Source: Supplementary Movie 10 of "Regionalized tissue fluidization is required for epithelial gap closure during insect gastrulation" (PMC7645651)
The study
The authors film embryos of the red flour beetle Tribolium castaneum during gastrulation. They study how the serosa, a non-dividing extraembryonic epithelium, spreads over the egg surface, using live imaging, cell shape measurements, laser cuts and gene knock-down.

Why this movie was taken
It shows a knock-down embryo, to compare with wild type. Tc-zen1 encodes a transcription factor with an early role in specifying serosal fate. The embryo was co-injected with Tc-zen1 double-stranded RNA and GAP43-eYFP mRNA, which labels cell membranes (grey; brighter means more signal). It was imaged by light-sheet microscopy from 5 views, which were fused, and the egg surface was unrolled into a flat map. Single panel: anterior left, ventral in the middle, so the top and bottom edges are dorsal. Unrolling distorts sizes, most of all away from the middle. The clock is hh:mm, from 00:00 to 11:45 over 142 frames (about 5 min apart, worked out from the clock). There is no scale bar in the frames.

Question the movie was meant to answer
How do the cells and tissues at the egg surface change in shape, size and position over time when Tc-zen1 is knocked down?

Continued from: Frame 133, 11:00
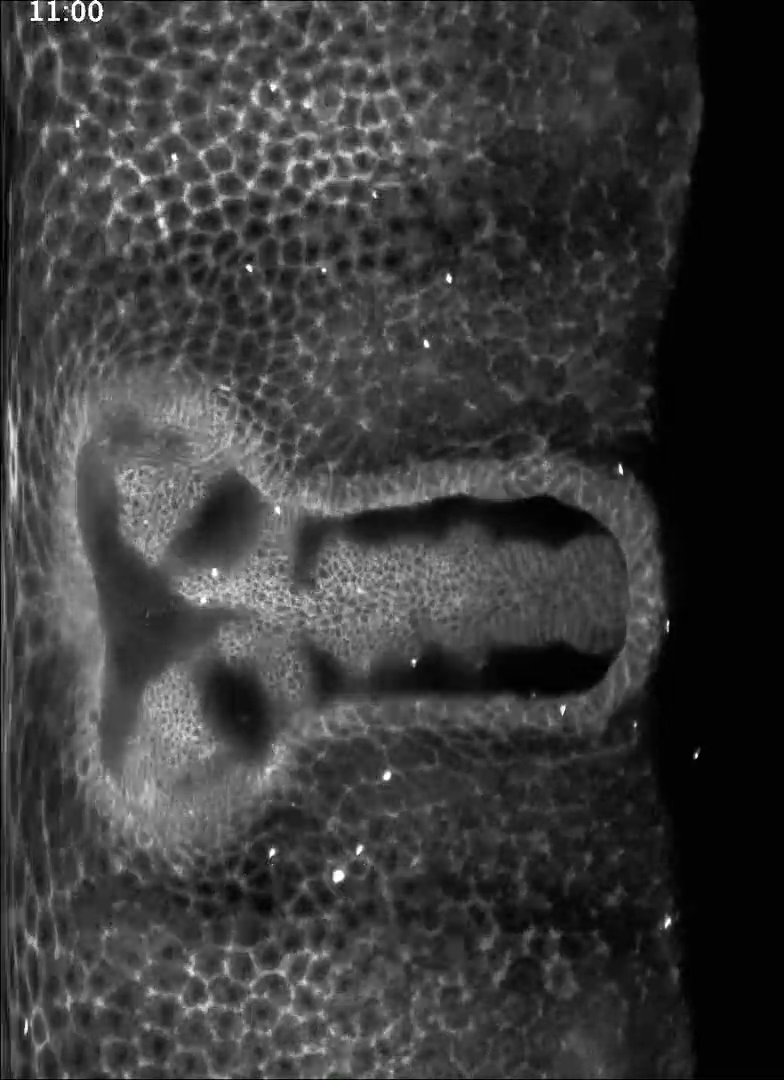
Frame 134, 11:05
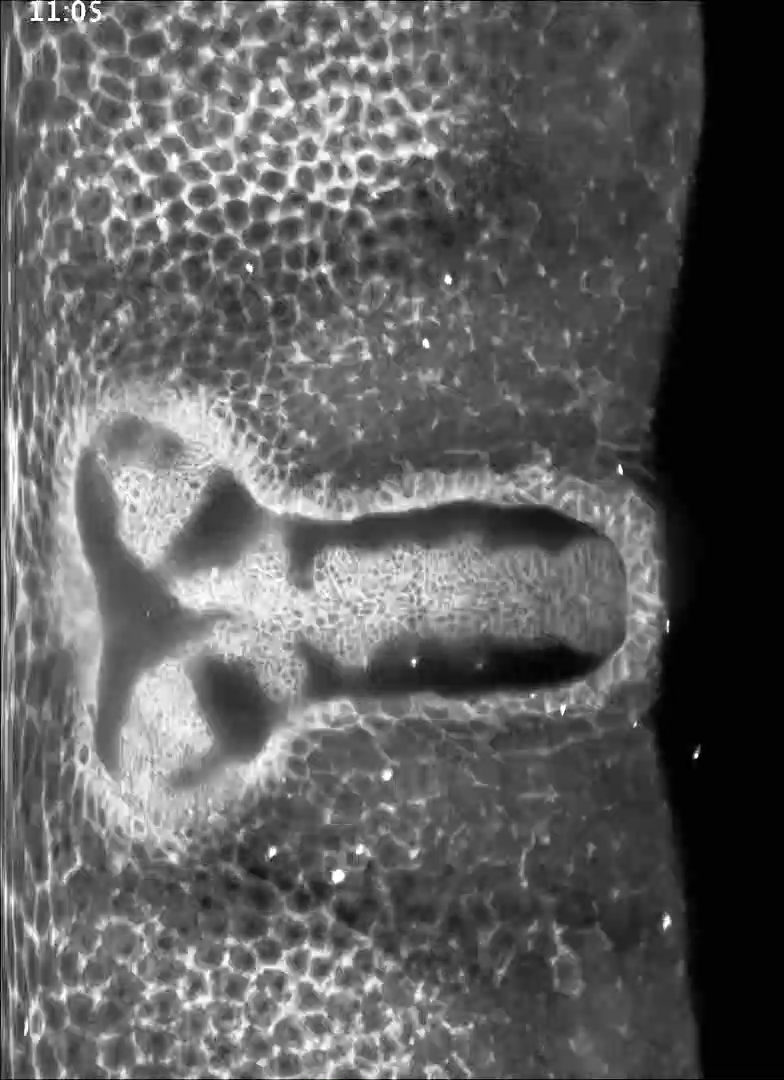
The embryo's architecture changes little in these five minutes: the tail, posterior rim and anterior head margin stay almost in place, and the fold remains open. GAP43-eYFP brightens abruptly, by about 60% in embryo and dorsal surface sheet alike, which points to altered display rather than new membrane.

The sampled depth probably changes too, because the trunk edges and head bridges now resemble those of 10:55 more than those of 11:00. The smoother trunk edge on one flank, and the lateral bridge between head and trunk that seems to dip beside one lobe, can both be explained this way. They are therefore weak evidence for or against segmental shaping, although shallow bulges along the other flank are slightly more distinct than at 10:55.

Surface cells on the dorsal and lateral sides remain far larger than the tightly packed trunk cells, which fits highly flattened amnion and shows that large, flat cells alone do not identify serosa. In the posterior-lateral sheet the outlines are broken, so cell size there is uncertain. Around the fold, rim cells remain elongated across the edge, consistent with the sheet bending over it.

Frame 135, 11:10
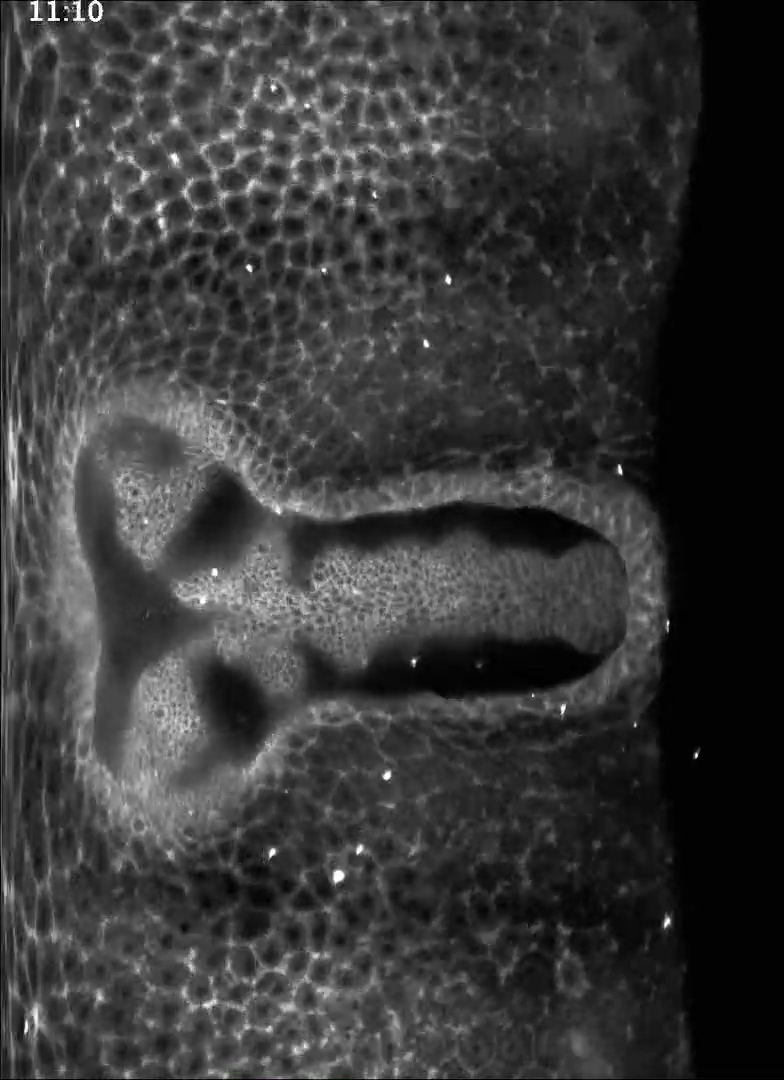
The embryo holds its form over these five minutes: the tail, the rim around it and the head lobes keep their positions, and the fold stays open, so there is no sign of the surface sheet resuming closure. GAP43-eYFP dims across embryo and surface sheet together, reversing the 11:05 brightening and supporting a display cause, since the structures themselves look almost the same.

In the posterior-lateral sheet a faint, patchy network of outlines shows, too incomplete to settle how broad those cells are. Where outlines are closed, further dorsally, surface cells are much larger than trunk cells, which still fits flattened amnion.

Within the germband, anterior trunk cells look compact and polygonal, whereas those toward the tail are elongated across the body axis. That arrangement is compatible with continuing convergent extension, although no lengthening is measurable here. The indentation just ahead of the tail persists on one edge, so it is probably real relief, but it does not establish segmentation.

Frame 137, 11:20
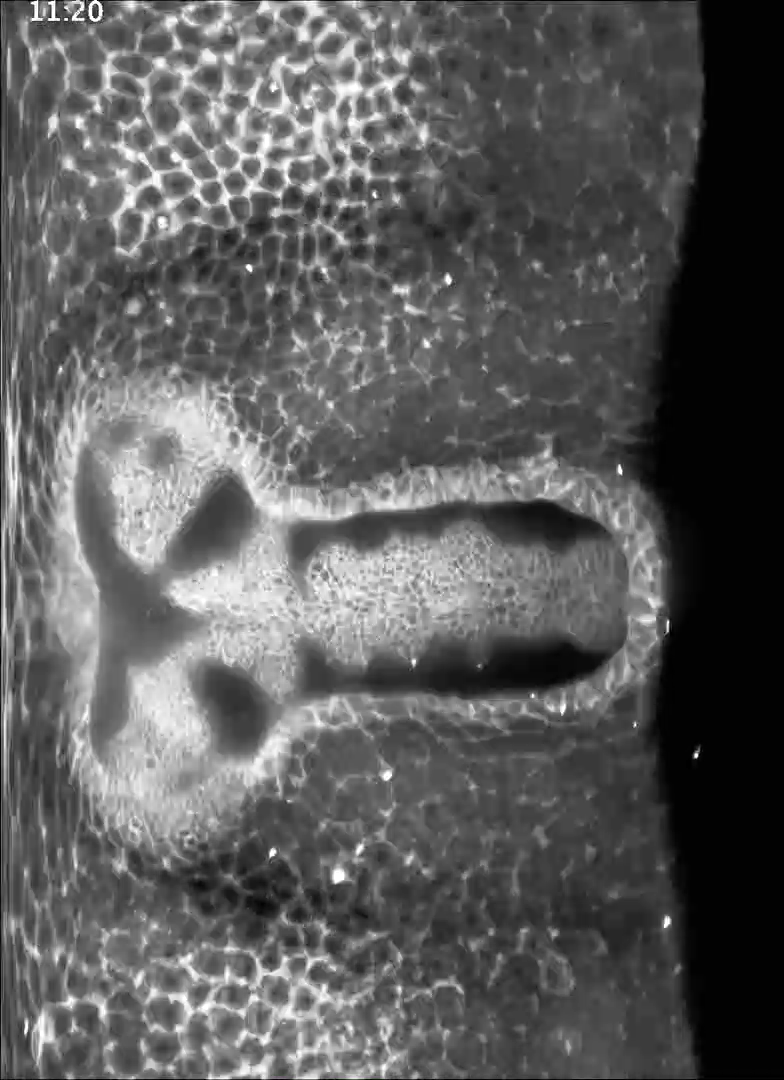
The germband keeps its overall form, but its trunk again shows repeated relief, now on both flanks. Several rounded bulges line the edges at 11:15, in a frame that resembles 11:00 and probably samples the same slightly different depth. They remain at 11:20, when most of the embryo again looks as it did at 11:10 except that the edges are no longer smooth. That makes real relief more likely than a depth effect alone: ectoderm and underlying mesoderm are probably being shaped into repeated units, although membranes do not identify segments. The brightening of GAP43-eYFP across the whole embryo at 11:20 is like that at 11:05 and does not explain the bulges.

The cleft between head and trunk also persists, while the tail and posterior rim hardly move and the fold stays open. Tall, elongated cells remain aligned across the rim, as expected if the surface sheet is bending into the fold without advancing over the embryo. Outlines in the posterior-lateral sheet are still too broken to size its cells, but dorsal surface cells remain broad, as flattened amnion would be.

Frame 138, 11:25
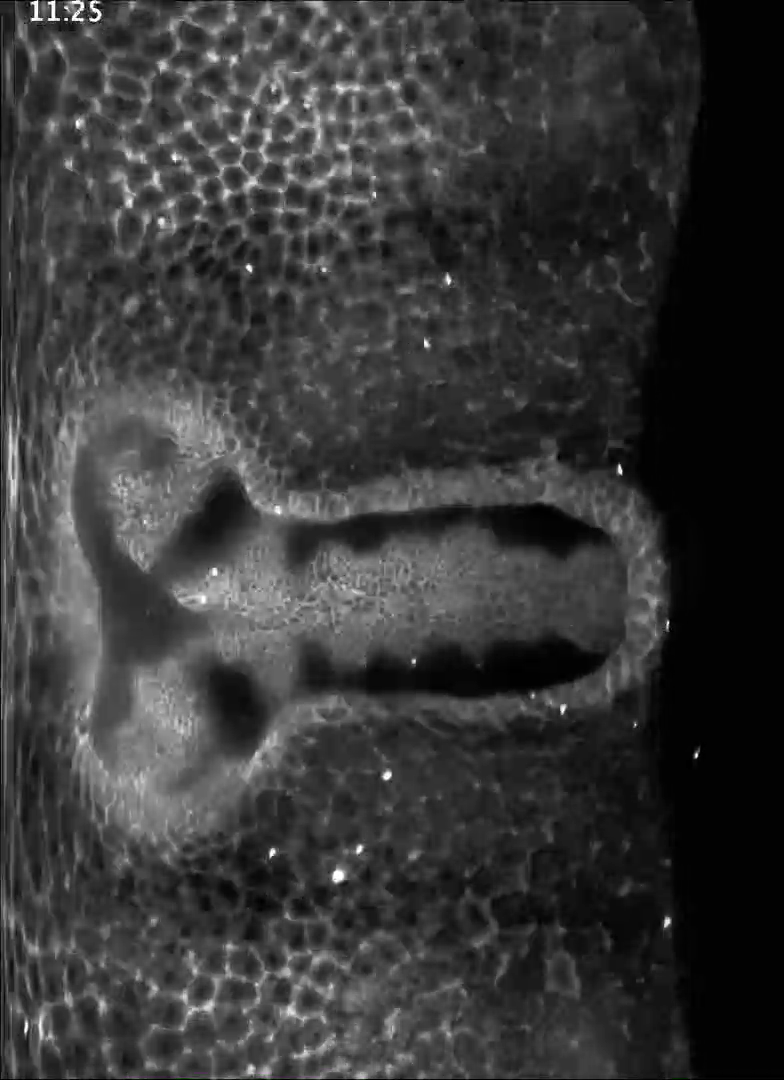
The embryo largely holds its form over these five minutes: the tail, the rim around it and the front of the head groove stay in place, so the surface sheet still makes no progress in closing over the germband. GAP43-eYFP dims across embryo and surface sheet together, as at 11:10, again pointing to imaging rather than membrane loss.

The trunk bulges persist on both flanks despite this dimming, and are especially distinct along one edge. Their survival through opposite brightness changes makes real, repeated relief more likely, consistent with early segmental shaping, though segment identity remains untested. The head–trunk cleft, in contrast, looks shorter and less sharp on the flank where it reached furthest inward at 11:20, so its apparent depth probably depends partly on the sampled layer.

Behind one head lobe, the bridge of tissue between the pit and the midline groove was already narrow at 11:10 and has only become dimmer. The lobe may be folding further away from the trunk, but a small depth shift could look the same.

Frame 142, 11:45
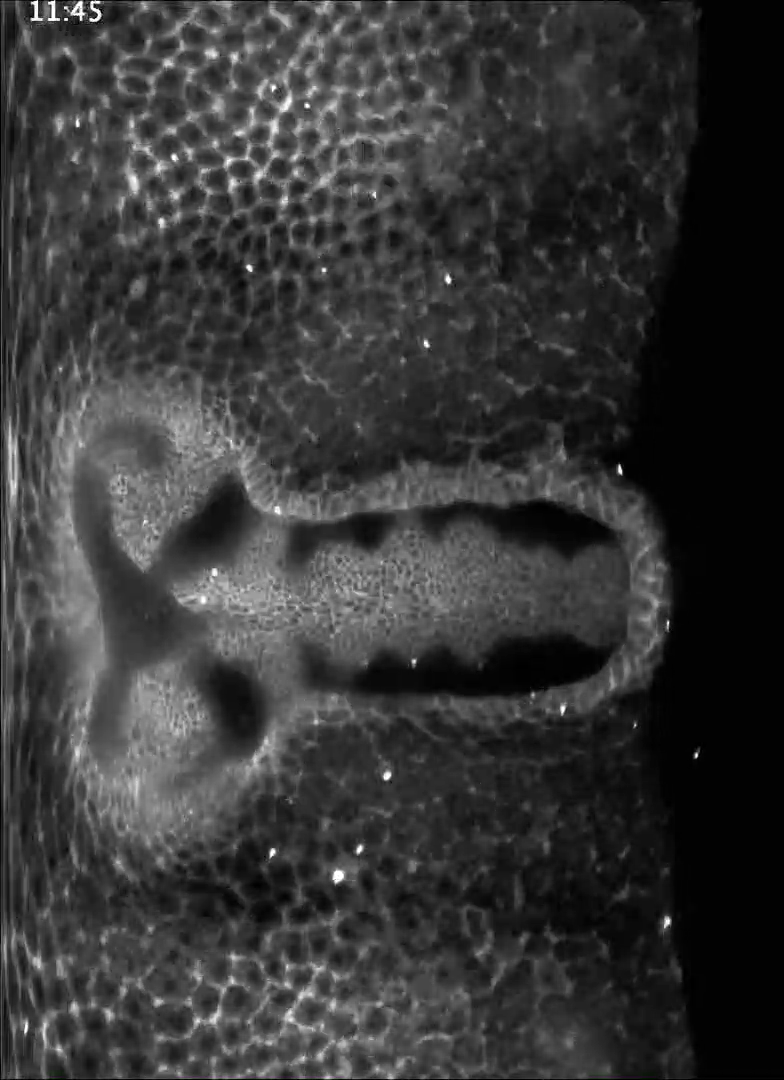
The germband keeps shaping itself inside a fold that has still not closed when the movie ends. Over these twenty minutes the trunk bulges stay in register on both flanks and become somewhat rounder. On one flank a bulge now reaches the fold wall and pinches the gap in two. Persistence through several more frames favours real, probably segmental relief, though membranes cannot show segment identity. The narrow bridge between one head pit and the midline groove also persists, so it is less likely to be a momentary depth effect, but it does not clearly deepen.

The tail, posterior rim and front of the head groove barely move, and rim cells remain tall and aligned across the edge. Dorsal and lateral surface cells hold their places; only the clarity of their outlines fluctuates. Within this movie, then, the embryo condenses, extends and folds after Tc-zen1 knock-down while the surface sheet, probably amnion, widens dorsally but never covers it. That is consistent with lost serosal fate, though fate itself was not labelled.

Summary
The blastoderm epithelium builds both the embryo and its covering by giving ventral and dorsal cells different shapes. From 00:00 to 01:30 GAP43-eYFP outlines sharpen into an orderly sheet. Between about 01:45 and 03:00 most of the sheet, including anterior-lateral cells, becomes finer-celled, probably by division, while an anterior-dorsal cap stays large-celled. From 03:45 anterior-lateral cells widen again as ventral cells pack; mid-dorsal cells follow by about 05:00 and grow four- to fivefold in area by 06:00. A midline strip, visible by 05:00, narrows, probably as mesoderm internalises, and a posterior notch becomes a fold enclosed behind by 06:30. Its rim advances until about 07:30, then reverses and has lost most of that ground by 11:45. The germband narrows and lengthens, probably by convergent extension, while the head sinks at its sides and separates into two lobes by 10:30. Repeated trunk bulges, probably segmental, are convincing from about 11:20. At 11:45 the fold is still open. The surface sheet is probably amnion, stretched dorsally by condensation as well as flattening actively.

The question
The movie answers how the surface changes shape and position clearly, but the effect of the knock-down only partly. Cells begin small and fairly similar (00:00); a limited anterior-dorsal cap leaves division (03:00); lateral and then dorsal cells enlarge in a graded pattern (04:30 to 06:00), while the ventral rudiment condenses, folds and elongates (06:00 to 10:30). No sharply bordered sheet sweeps from the anterior, and none closes over head or trunk (10:30, 11:10, 11:45). In a wild-type embryo of the same study, the serosa covers the dorsal side and its window shrinks and closes roughly five hours after the posterior pit, a span this embryo passes with the fold open, though imaging conditions may differ. A reduced undivided cap, head lobes left uncovered and amnion in place of serosa are reported after strong knock-down (PMC11274815), so this fits lost serosal fate. However, there is no fate marker here, unrolling distorts dorsal areas, and changes in brightness and sampled depth alter which outlines are resolved. The same work reports delayed folding and an eventual ventral pouch over thorax and abdomen, so further cover after 11:45 cannot be excluded.

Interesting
First, mid-dorsal cells widen four- to fivefold although they lay in the fine-celled region at 03:00. Flattening may therefore not require early exit from division or serosal identity. In other Tribolium embryos the dorsal ectoderm also flattens during condensation (PMC6047830). I am moderately confident; tracking labelled nuclei alongside amnion and serosa markers would test it.

Second, the posterior rim advances for an hour, then gives back about half that ground by 09:00 and some four-fifths by 11:45, while the tail extends against it and its elongated cells stay lined up around the opening. Starting the fold may not need serosa, whereas holding and finishing closure may need its spreading or a contractile edge. The reversal is clear, its cause a guess. Laser cuts at the rim and live myosin, compared with wild type, would test this.

Third, trunk bulges persist on both flanks through changes in brightness and sampled depth (11:15 to 11:45), suggesting that segmental shaping proceeds without embryonic cover. I am fairly sure the relief is real, less sure it is segmental. Staining for Engrailed or another segment marker, with cross-sections from the original volumes, would show whether bulges match segments.

